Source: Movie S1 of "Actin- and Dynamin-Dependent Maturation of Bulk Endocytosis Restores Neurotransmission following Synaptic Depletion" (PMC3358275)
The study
The authors stimulate the nerve of isolated neuromuscular preparations (iliofibularis muscle of adult toads, Bufo marinus), image the living terminals with a membrane dye, and test how the terminals take back membrane after heavy transmitter release, and what actin and dynamin do in it.

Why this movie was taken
It is part of the basic description of an untreated terminal, with no inhibitor. Green is FM1-43, a dye that becomes strongly fluorescent only in membrane. It was loaded with low-frequency stimulation (caption: 2 Hz for 5 min; main text: 1 Hz) and washed; the main text adds a second low-frequency stimulation to leave the dye mainly on the terminal's plasma membrane. The nerve was then stimulated at 20 Hz for 10 min. Single-panel confocal time-lapse, starting in the final 4 min of stimulation and continuing afterwards; according to the caption, an asterisk marks the end of stimulation. Frame interval, total duration and scale are not given.

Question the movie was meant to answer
Do the shape of the nerve terminal and the distribution of the dye change during and after strong stimulation, and if so, when and where?

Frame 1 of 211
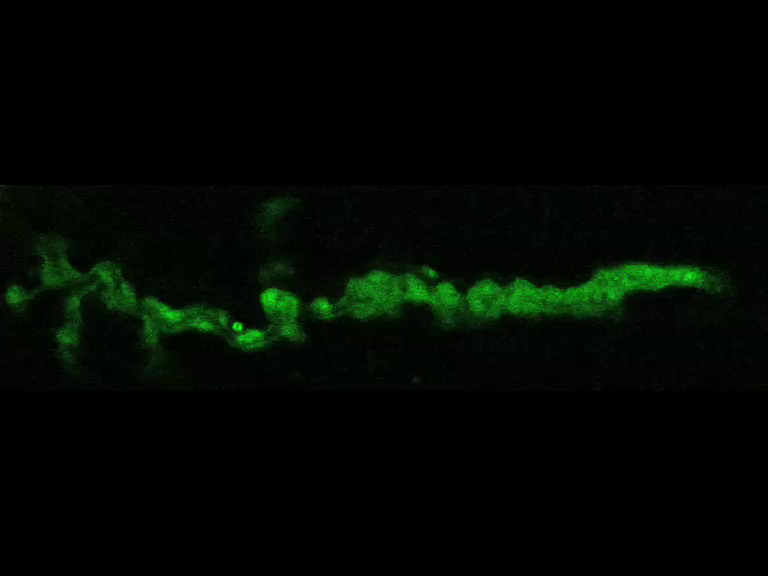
A toad motor axon ends here on a muscle fibre as a branched chain of swellings joined by narrower necks. In motor terminals generally, each spike lets calcium in at active zones facing the muscle, and vesicles fuse to release acetylcholine. Each fusion adds membrane to the terminal surface, which must be retrieved, vesicle by vesicle through clathrin and dynamin or, under heavy load, as larger infoldings whose formation is thought to need actin. At 20 Hz, addition can outrun retrieval, so the experiment asks whether surplus membrane reshapes the terminal and where it goes once firing stops.

The terminal has already fired at 20 Hz for about six minutes, yet it still holds FM1-43 along its length. Dye in vesicles that fuse can wash away, so the remaining signal probably combines surface membrane with internal membrane that has kept or retaken dye. The broad branch is fairly evenly stained, finely mottled inside and without a sharp bright rim, so this single optical section cannot separate surface from vesicle clusters. A few compact bright spots, notably beside a thin segment, could be endocytosed membrane or folded surface. The lobed outline may be normal varicosities or swelling already under way; without a resting image, this frame is only the baseline.

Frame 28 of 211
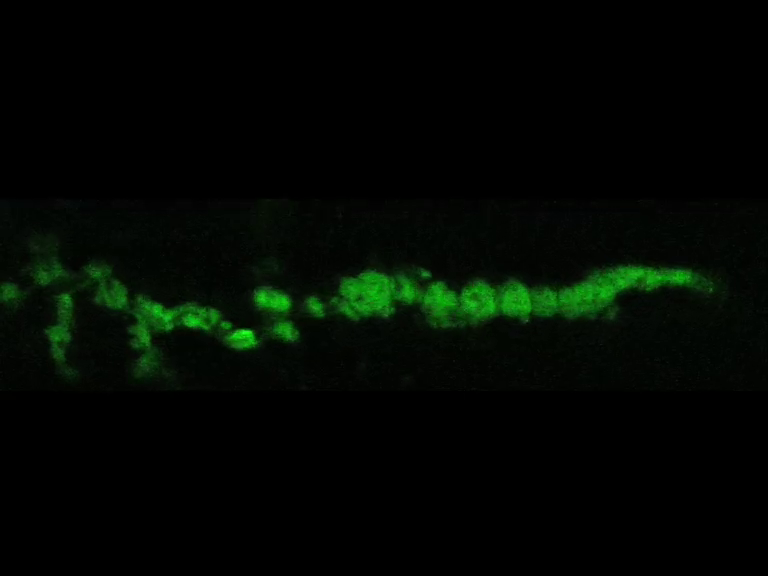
The terminal probably did little to its shape over most of this interval, even though it was still within the 20 Hz train as far as the frames show (no end-of-stimulation mark has appeared). Its outline and branches hold steady and the stain dims slightly. That would fit dye leaving with fusing vesicles, but bleaching or a small focus change would look the same.

The later change is faster. The varicosities become brighter, rounder and more distinct, with less stain in the necks between them, and small unstained pockets show inside the broadest one, perhaps mitochondria or other dye-free cytoplasm. Swelling from surplus membrane could round them up. However, the preparation shifts at the same time, some side structures fade and others sharpen, so a new optical section is the simpler explanation. With the dye washed out, fresh uptake is also an unlikely cause of the brightening.

The compact spot beside the thin segment looked hollow before fading, suggesting a membrane shell rather than a vesicle cluster.

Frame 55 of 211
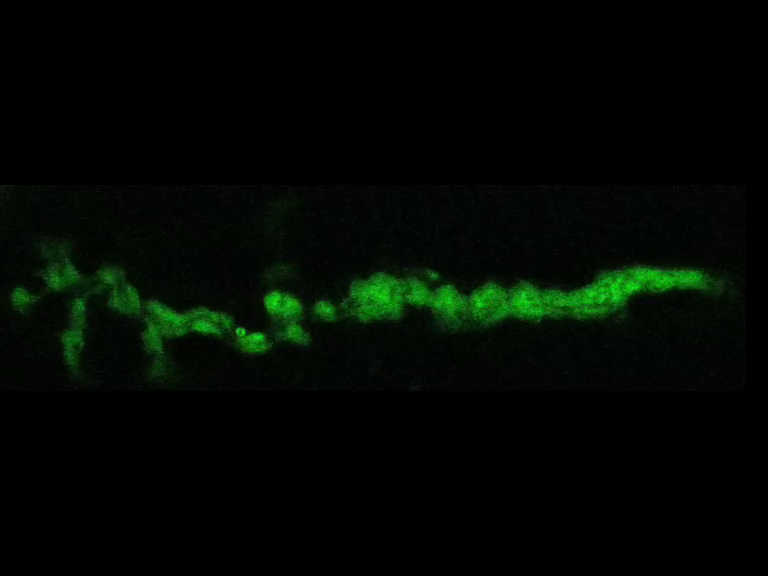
The terminal mostly holds its form over this interval, with no sustained swelling or net dye movement, and still no mark for the end of the 20 Hz train. The varicosities in the broad branch, which had looked round and separate, blend again as stain fills the necks between them. Membrane could flow back, but dimming and recovery of much of the terminal around the same time makes a changing focal plane likelier. This weakens the earlier suggestion that surplus membrane was rounding them up.

The small shell beside the thin segment was not lost, as its fading might have implied: it returns as a clear ring, blurs as the terminal dims, then sharpens in the same place beside its neighbouring varicosity. Dye-bearing membrane around an unstained core, far larger than a synaptic vesicle, suggests a bleb or large vacuole. FM1-43 marks the membrane but cannot show whether the core is open to the outside. Its persistence argues against a brief endocytic event.

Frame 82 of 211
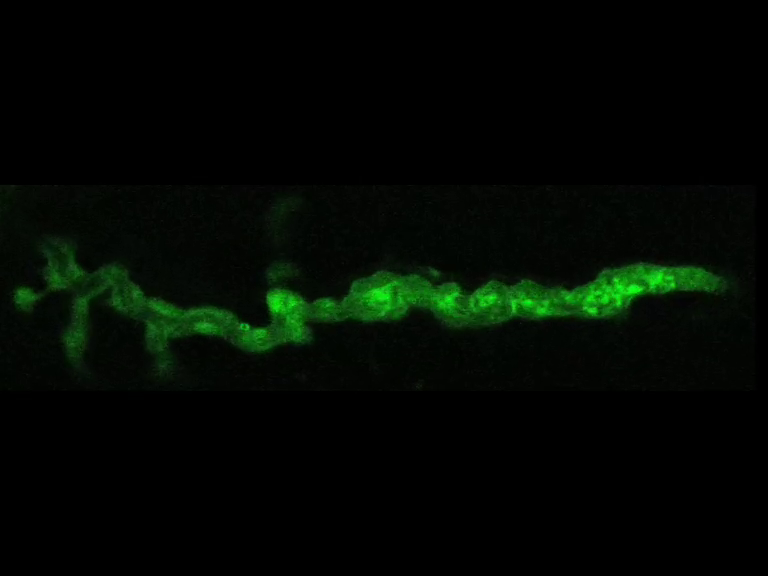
The 20 Hz train ends in this interval, marked by the asterisk (frame 73), and the terminal's dye-bearing membrane begins to gather into coarse internal patches. The stain is still fairly even up to the mark. Clumps strengthen within a few frames after it, first in the distal part of the broad branch and slightly later along its middle, while the surrounding margin stays dimmer. With evoked fusion stopped, retrieval would probably run unopposed and pull surplus surface membrane inward. Patches this large would fit bulk infoldings or clustered endosomes, but they could be either internal or still joined to the surface.

The terminal also begins to swell at its narrowest places. The neck that ties the isolated varicosity to the broad branch widens by about a third and the distal segment slightly, while the large varicosity hardly changes. A small focal shift just before the mark adds to this, but the necks go on widening after the focus-sensitive thin segment has steadied, so focus alone does not explain it. Surplus membrane, or water entering after heavy firing, could be the cause. The small shell persists, so it is not a product of the recovery.

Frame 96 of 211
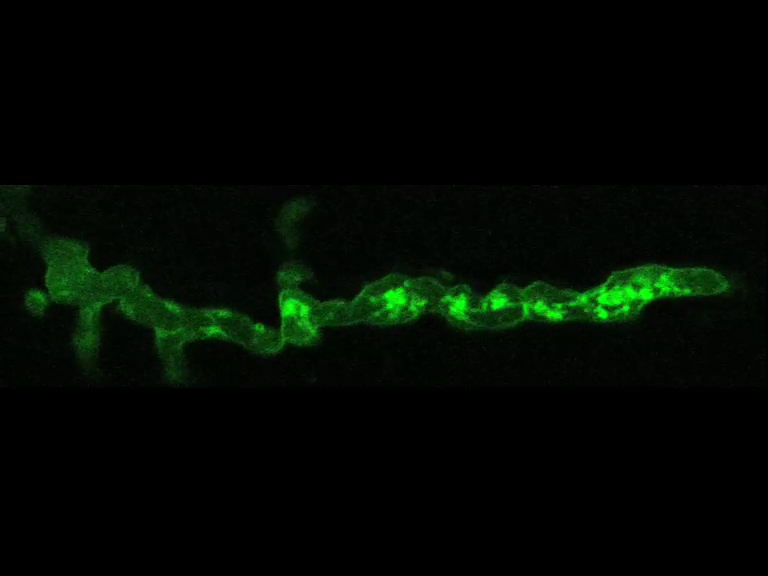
The terminal now separates its dye-bearing membrane into two compartments: a thin surface outline and compact internal masses, with dim cytoplasm between. The patches from the end of the train brighten and consolidate in place along the middle and distal branch. The rim emerges gradually, clearest at the distal tip and around the bright varicosity at the bend. That gap makes most patches look internal, although a bright line crossing the middle of the branch, at a constriction between varicosities, could be an infolding still joined to the surface. Continued retrieval after firing, with cisternae or endosomes clustering, would probably do this; FM1-43 cannot show whether they have pinched off.

The swelling also continues, step by small step. The proximal end fills out from thin, forked profiles into a broad, even lobe, and the proximal branch and distal segment widen by about a tenth, while the large varicosity keeps its width. Side structures brighten at the same time, so a slow focal drift may add to the effect and to the clearer rim. The swollen proximal region gains few patches, so membrane accumulates unevenly along the terminal.

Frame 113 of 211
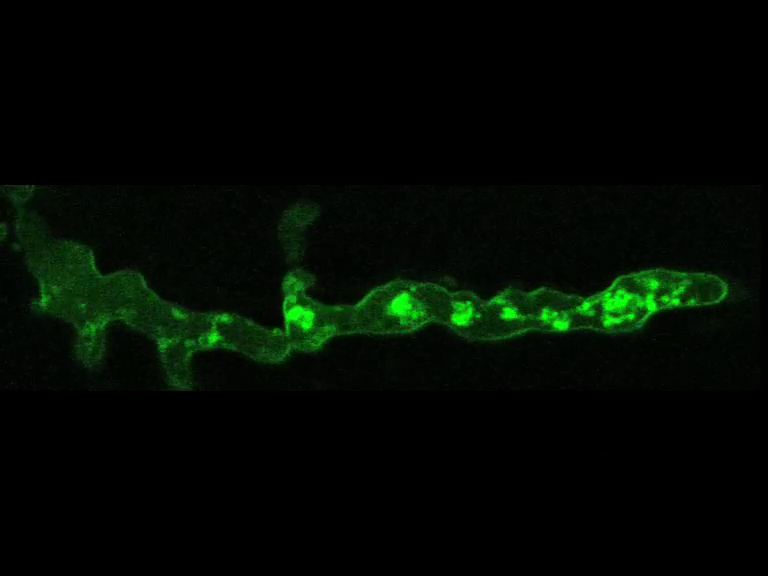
The terminal swells along its whole length while it keeps sorting dye-bearing membrane into discrete internal bodies. The neck beyond the bend and the distal segment each widen by about a fifth in this interval and the large varicosity by about a tenth, so the constrictions open and the chain of beads begins to look like one tube. Most of this is gradual, with only a small extra step at the end, so focal drift can be no more than part of it. Surface membrane left over from the train, or water entering after heavy firing, could drive the swelling.

The bright line in the middle of the branch supports this reading. It shortens and slants over many frames while staying joined to the lower surface outline, and that outline finally runs smoothly past it. It was probably surface membrane folded in at a constriction that opened as the branch filled out.

Inside, the large distal patch breaks up into lumps with dark gaps, at least one small body toward the tip looks ring-like, and the middle patches become more compact. These are probably cisternae or vacuoles from bulk retrieval. In cultured neurons such vacuoles disappear as new synaptic vesicles form [PMC4107917], but no such redistribution appears here.

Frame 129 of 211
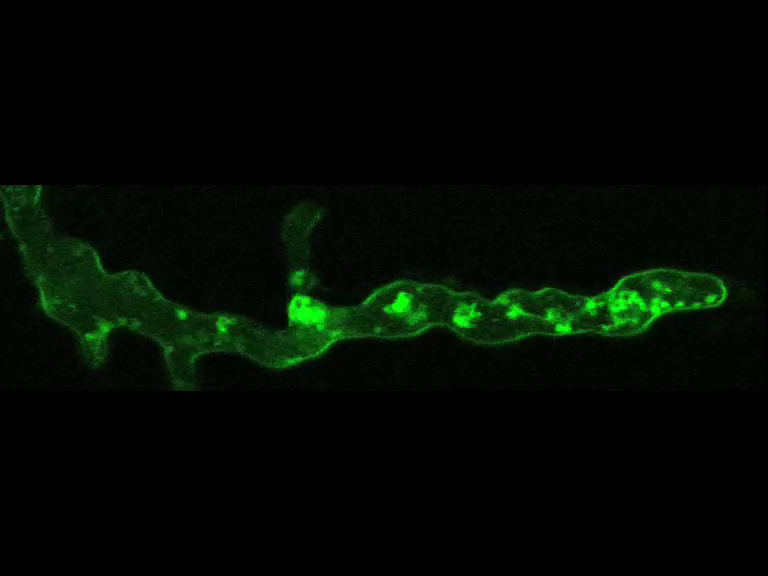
The terminal reaches its greatest swelling in this interval, while its retrieved membrane stays in stable, separate compartments. The broad branch widens at every point until about frames 124-128. It then covers about 30% more area than at the end of the train; the neck beyond the bend is about 70% wider, the distal segment nearly half again as wide, and the large varicosity only about a fifth wider. The constrictions therefore open most and a smooth, continuous rim outlines a nearly even tube. The thin segment above the bend, sensitive to focus, stays mostly equally bright meanwhile, so focal drift is a poor explanation. Unretrieved surface membrane gives slack for swelling, but FM1-43 does not report whether water entry drives it.

The internal masses stay almost where they were, so they are probably held in place or too large to diffuse far. The mass at the bend resolves into lobes around dark cores, and a small ring appears near the proximal side branch, fitting clustered vacuoles or cisternae.

The last step is abrupt: the bend mass brightens and enlarges, faint haze appears beside it, and the proximal end changes form. A focal shift or recording gap may contribute, but the haze is new.

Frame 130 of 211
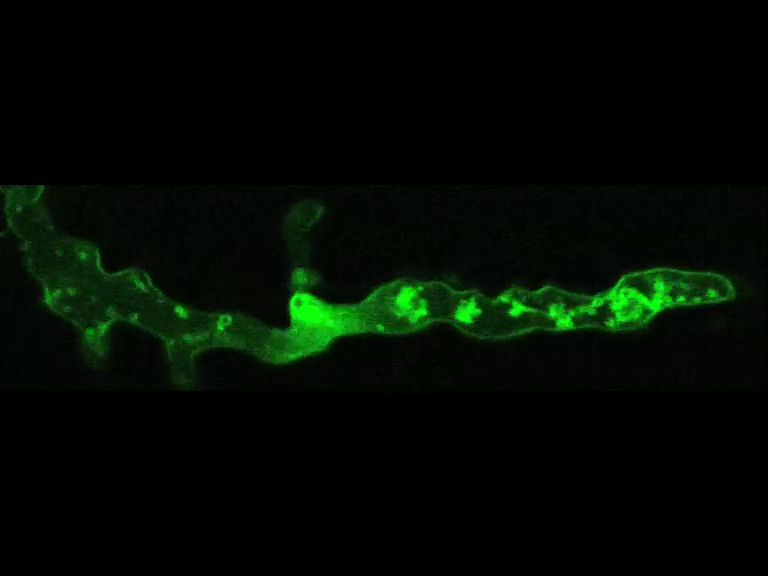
The terminal abruptly gains diffuse dye signal at the bend and, in the same step, begins to shrink back. The haze that had just appeared beside the bend mass now fills the cytoplasm there and grades through the neck into the next varicosity, masking the rim. The mass might be shedding membrane as vesicles too small to resolve, which would spread like this; local damage, with dye reaching mitochondria and other internal membranes, is another possibility. New uptake is unlikely with the dye washed out.

The outline narrows along most of the branch at once, and by about a tenth in the distal segment, although the haze is still confined to the bend region. A leak opening at the swollen bend could both relieve the swelling and let dye spread, but nothing here reports a leak. Distal masses also take new outlines and small bodies appear in the proximal lobe, so a change of optical section or a gap in recording probably exaggerates the step. Focus alone would not obviously brighten only the bend. Whether haze and narrowing persist will be the test. The ring near the proximal side branch returns sharply, and a dark core remains in the bend mass, both supporting vacuole-like compartments.

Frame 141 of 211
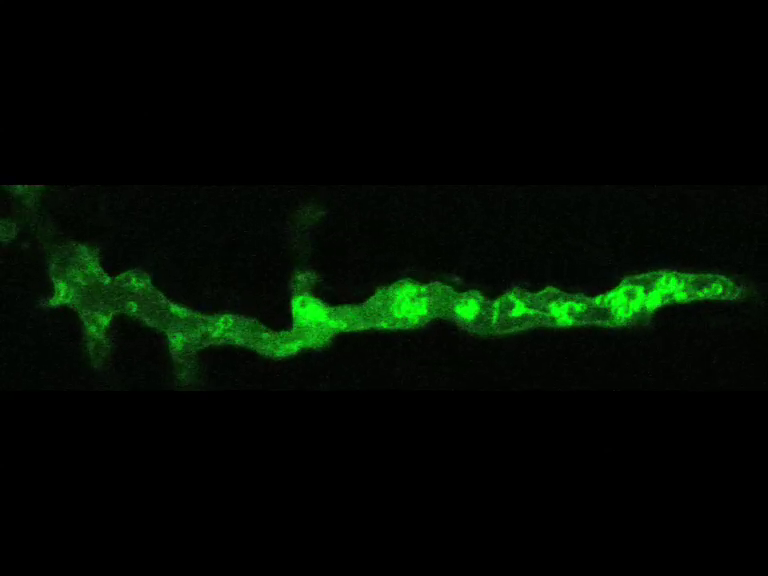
The terminal deflates while diffuse dye-bearing material spreads from the bend in both directions, so both changes pass the test set earlier. The branch narrows frame by frame, losing a further tenth or so of its width at most sites, and constrictions begin to return. The sharp surface rim fades in the same period, partly because the cytoplasm beside it brightens; continued retrieval of surface membrane would also thin it. The focus-sensitive thin segment is steady for most of this time, so the narrowing is probably real.

The haze travels with distance. It fills the next varicosity first, then its neighbour and the proximal branch, while the bend itself dims; the distal segment keeps its dark cytoplasm longest. That looks like redistribution from a local source. Small vesicles budding from the vacuoles and mixing along the terminal could do this and would begin to rebuild a vesicle pool. However, the large masses do not obviously shrink, and the abrupt start at one place fits local damage, with dye reaching internal membranes, at least as well.

The distal masses resolve into rings around dark cores, including a distinct one near the tip, strengthening the case for vacuoles.

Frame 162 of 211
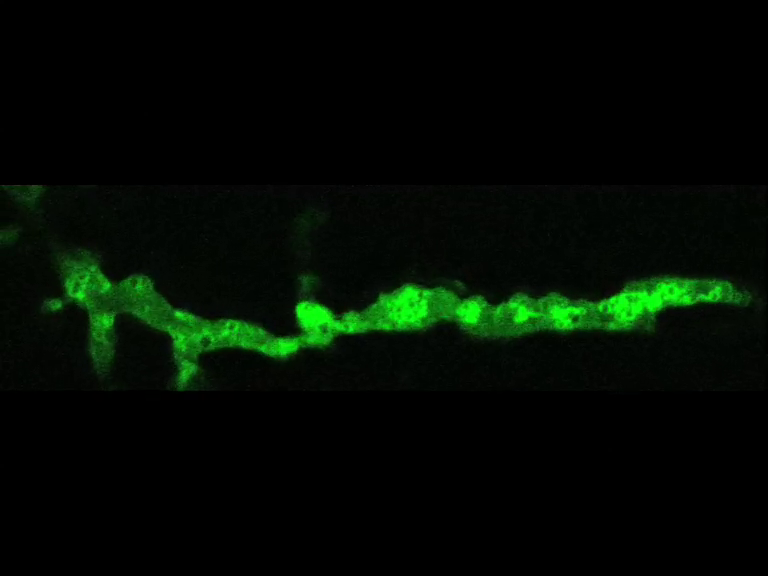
The terminal finishes losing its swelling and returns close to the width it had at the end of the train. The narrowing began well before this interval and continues through it: the bend stays indented beside its rounded mass and the beaded outline is back. One step here is optical, when the thin segment fades, the proximal side branches sharpen and the outline changes form together. It does not account for the narrowing, because the branch was already narrowing and several sites measure slightly wider, not narrower, across it. The earlier smoothing at the bend was therefore transient swelling.

The diffuse stain has meanwhile evened out. Cytoplasm between clusters, far from the bend as well as near it, is now about twice as bright as before the haze began, and the surface rim no longer stands out. Dispersed vesicles would look like this, but so would dye on mitochondria and other internal membranes after damage.

Most of the dye-bearing membrane nevertheless stays in separate clusters riddled with round unstained cores. They keep their places, and one core near the proximal side branch persists. These are probably vacuoles or cisternae, although organelles excluding dyed vesicles could also leave such gaps.

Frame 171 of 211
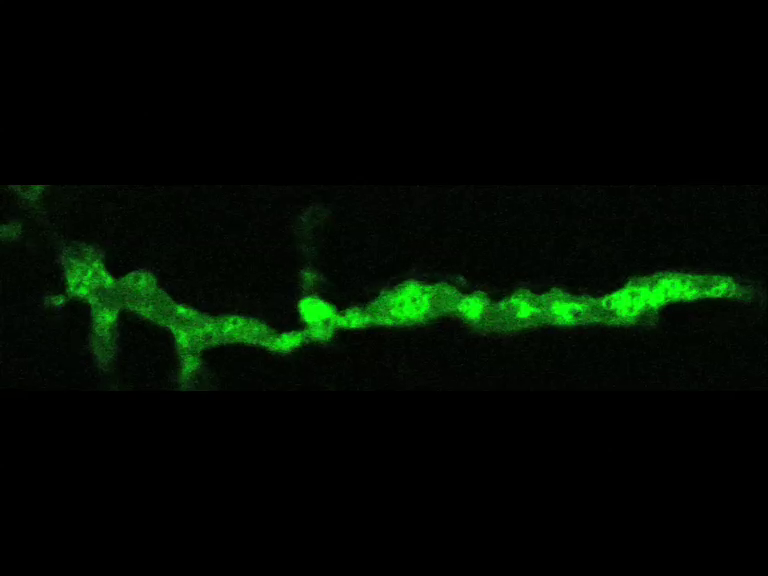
The terminal has settled into a near-steady state: its dye-bearing membrane stays in the same clusters at the bend and along the middle and distal branch, with no visible merging, travel or dispersal. The brightening of the clusters and distal cytoplasm noted before does not clearly continue, so it gives little support for ongoing vesicle budding and mixing. Retrieval into these compartments has probably slowed or finished, while any conversion into small vesicles is too slow, or too fine, to see here.

The unstained pocket beneath the bend mass and one in a middle cluster persist, as expected of vacuoles or trapped organelles. The core near the proximal side branch and the small rings at the proximal end blur, while the thin segment above the bend becomes slightly clearer; slight focal drift explains this better than vacuoles collapsing. The neck on the proximal side of the bend dims slightly but stays connected, and the indented outline holds, with no sign of renewed swelling.

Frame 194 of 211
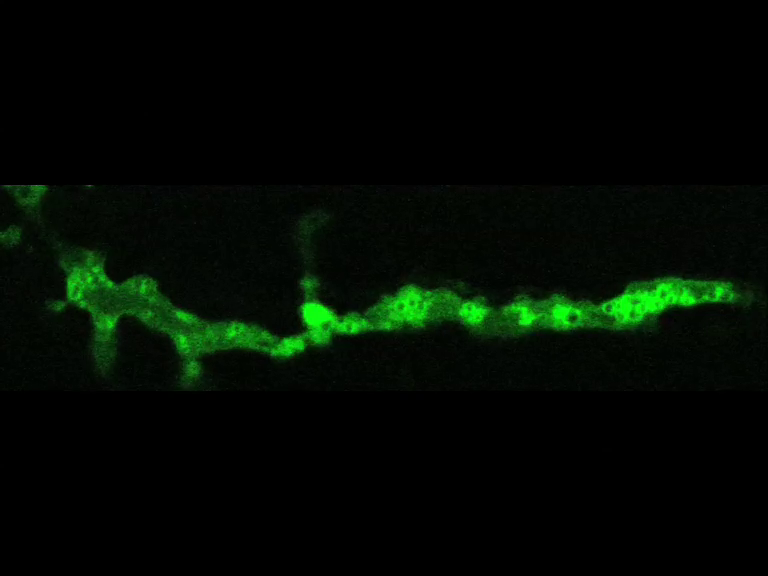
The terminal keeps its retrieved membrane in the same stationary clusters, which now resolve into many small dye-lined compartments packed side by side. In the distal cluster, round dark cores become more distinct and appear more numerous, most clearly by the end, while the ring at its proximal edge and the dark core in a middle cluster persist throughout. The cluster as a whole neither spreads nor shrinks clearly. This looks like a honeycomb of vacuoles or cisternae, perhaps with mitochondria among them, rather than a solid vesicle pool.

New vacuoles could be forming or swelling, but sharper focus is the simpler reading: small rings at the proximal end, blurred before, also return, and the spot above the bend brightens. Their return supports the earlier view that those vacuoles had not collapsed. The proximal neck beside the bend looks slightly thinner, which could be subsiding swelling or a shifted section. The stain between clusters does not become more even, so rebuilding of a dispersed vesicle pool remains unseen.

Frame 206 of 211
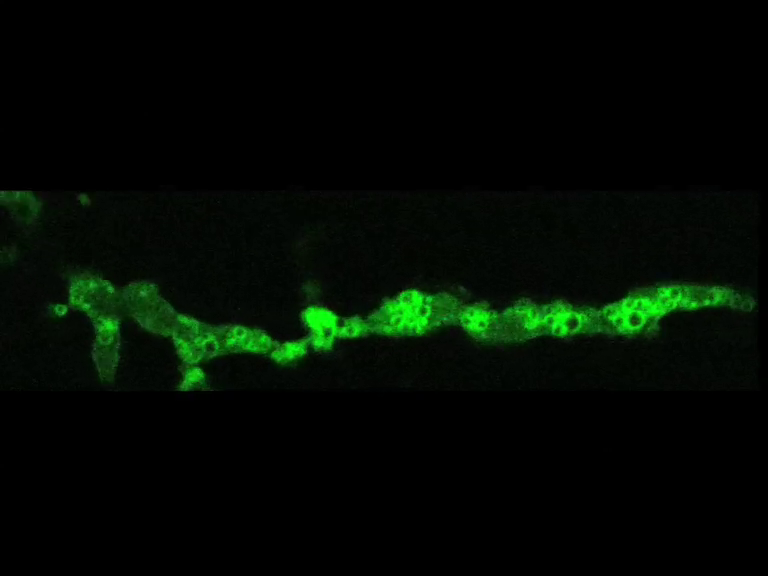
The terminal now shows much of its dye-bearing membrane as round shells with unstained interiors, along nearly its whole length. Two changes are mixed here. The dark core in the middle-branch cluster widens gradually within the same ring, by about half in sectioned area before the focus visibly moves, so this vacuole may really be growing, by fusing with others or taking in fluid; no merger is visible. The large core in the distal cluster instead opens in a single step (frames 203-204), as the thin segment above the bend dims. Soon afterwards the proximal side branches and a small ring beside the proximal end sharpen. That core, and the rings that emerge proximal to the bend, have probably come into the optical section rather than formed. Such smooth, complete rims favour vacuoles over mitochondria for the larger cores.

A small round compartment also appears in the notch between the bend mass and its distal neighbour, then loses its outer rim in the same focal change.

The clusters stay in place. The cytoplasm between them is much dimmer than the clusters but keeps the diffuse stain gained during the spread from the bend, so that material has not cleared, whether it is vesicles or other stained membrane.

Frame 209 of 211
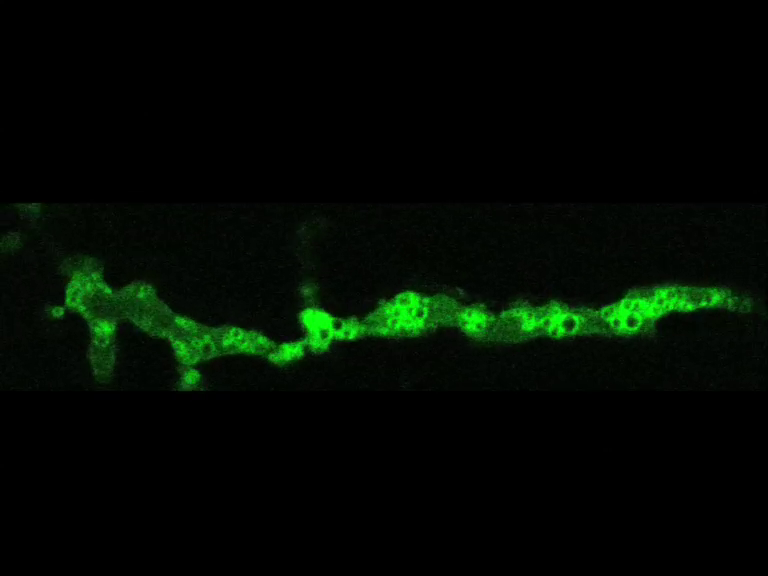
The terminal again shows a round, unstained compartment edged by dye-bearing membrane in the notch between the bend mass and its distal neighbour. It had been visible there with a nearly closed rim shortly before and had since looked open to the outside; over the last frames its outer rim becomes complete again. The thin segment above the bend brightens again over the same frames, while the small ring beside the proximal end blurs. The compartment is therefore probably a vacuole or bleb already present that moves in and out of the optical section, rather than surface membrane newly arching over fluid. FM1-43 still cannot show whether its core is sealed.

Elsewhere the large middle and distal cores keep about the same size and place, so the widening seen before does not clearly continue. The membrane remains in stationary vacuole-like clusters, and the fainter diffuse stain between them does not visibly change.

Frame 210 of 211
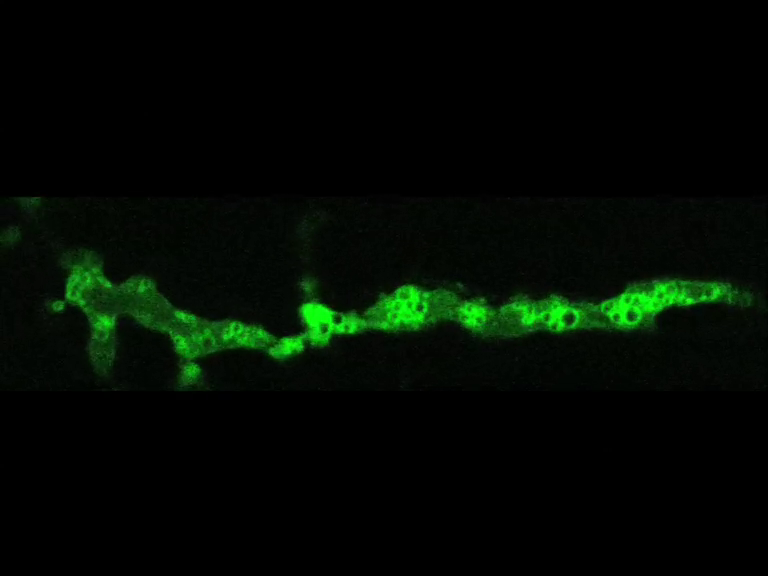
The terminal does not visibly reorganise over this single step: its dye-bearing membrane stays in the same vacuole-like clusters along the whole branch. The terminal shifts slightly as a unit, and the clusters keep their places relative to one another, so this is probably movement of the muscle or preparation rather than vacuoles travelling through the cytoplasm.

The compartment in the notch beside the bend persists at about the same size, with only a thin, faint rim on its outer side; FM1-43 still cannot show whether its core is sealed or open to the outside. The large middle and distal cores neither clearly grow nor merge. The small body beside the proximal end regains a hint of its ring, which fits a slight focal change. Cytoplasm between clusters stays dimmer than the clusters and keeps the diffuse stain it gained earlier, so nothing in this step shows either further dispersal or clearing of that material.

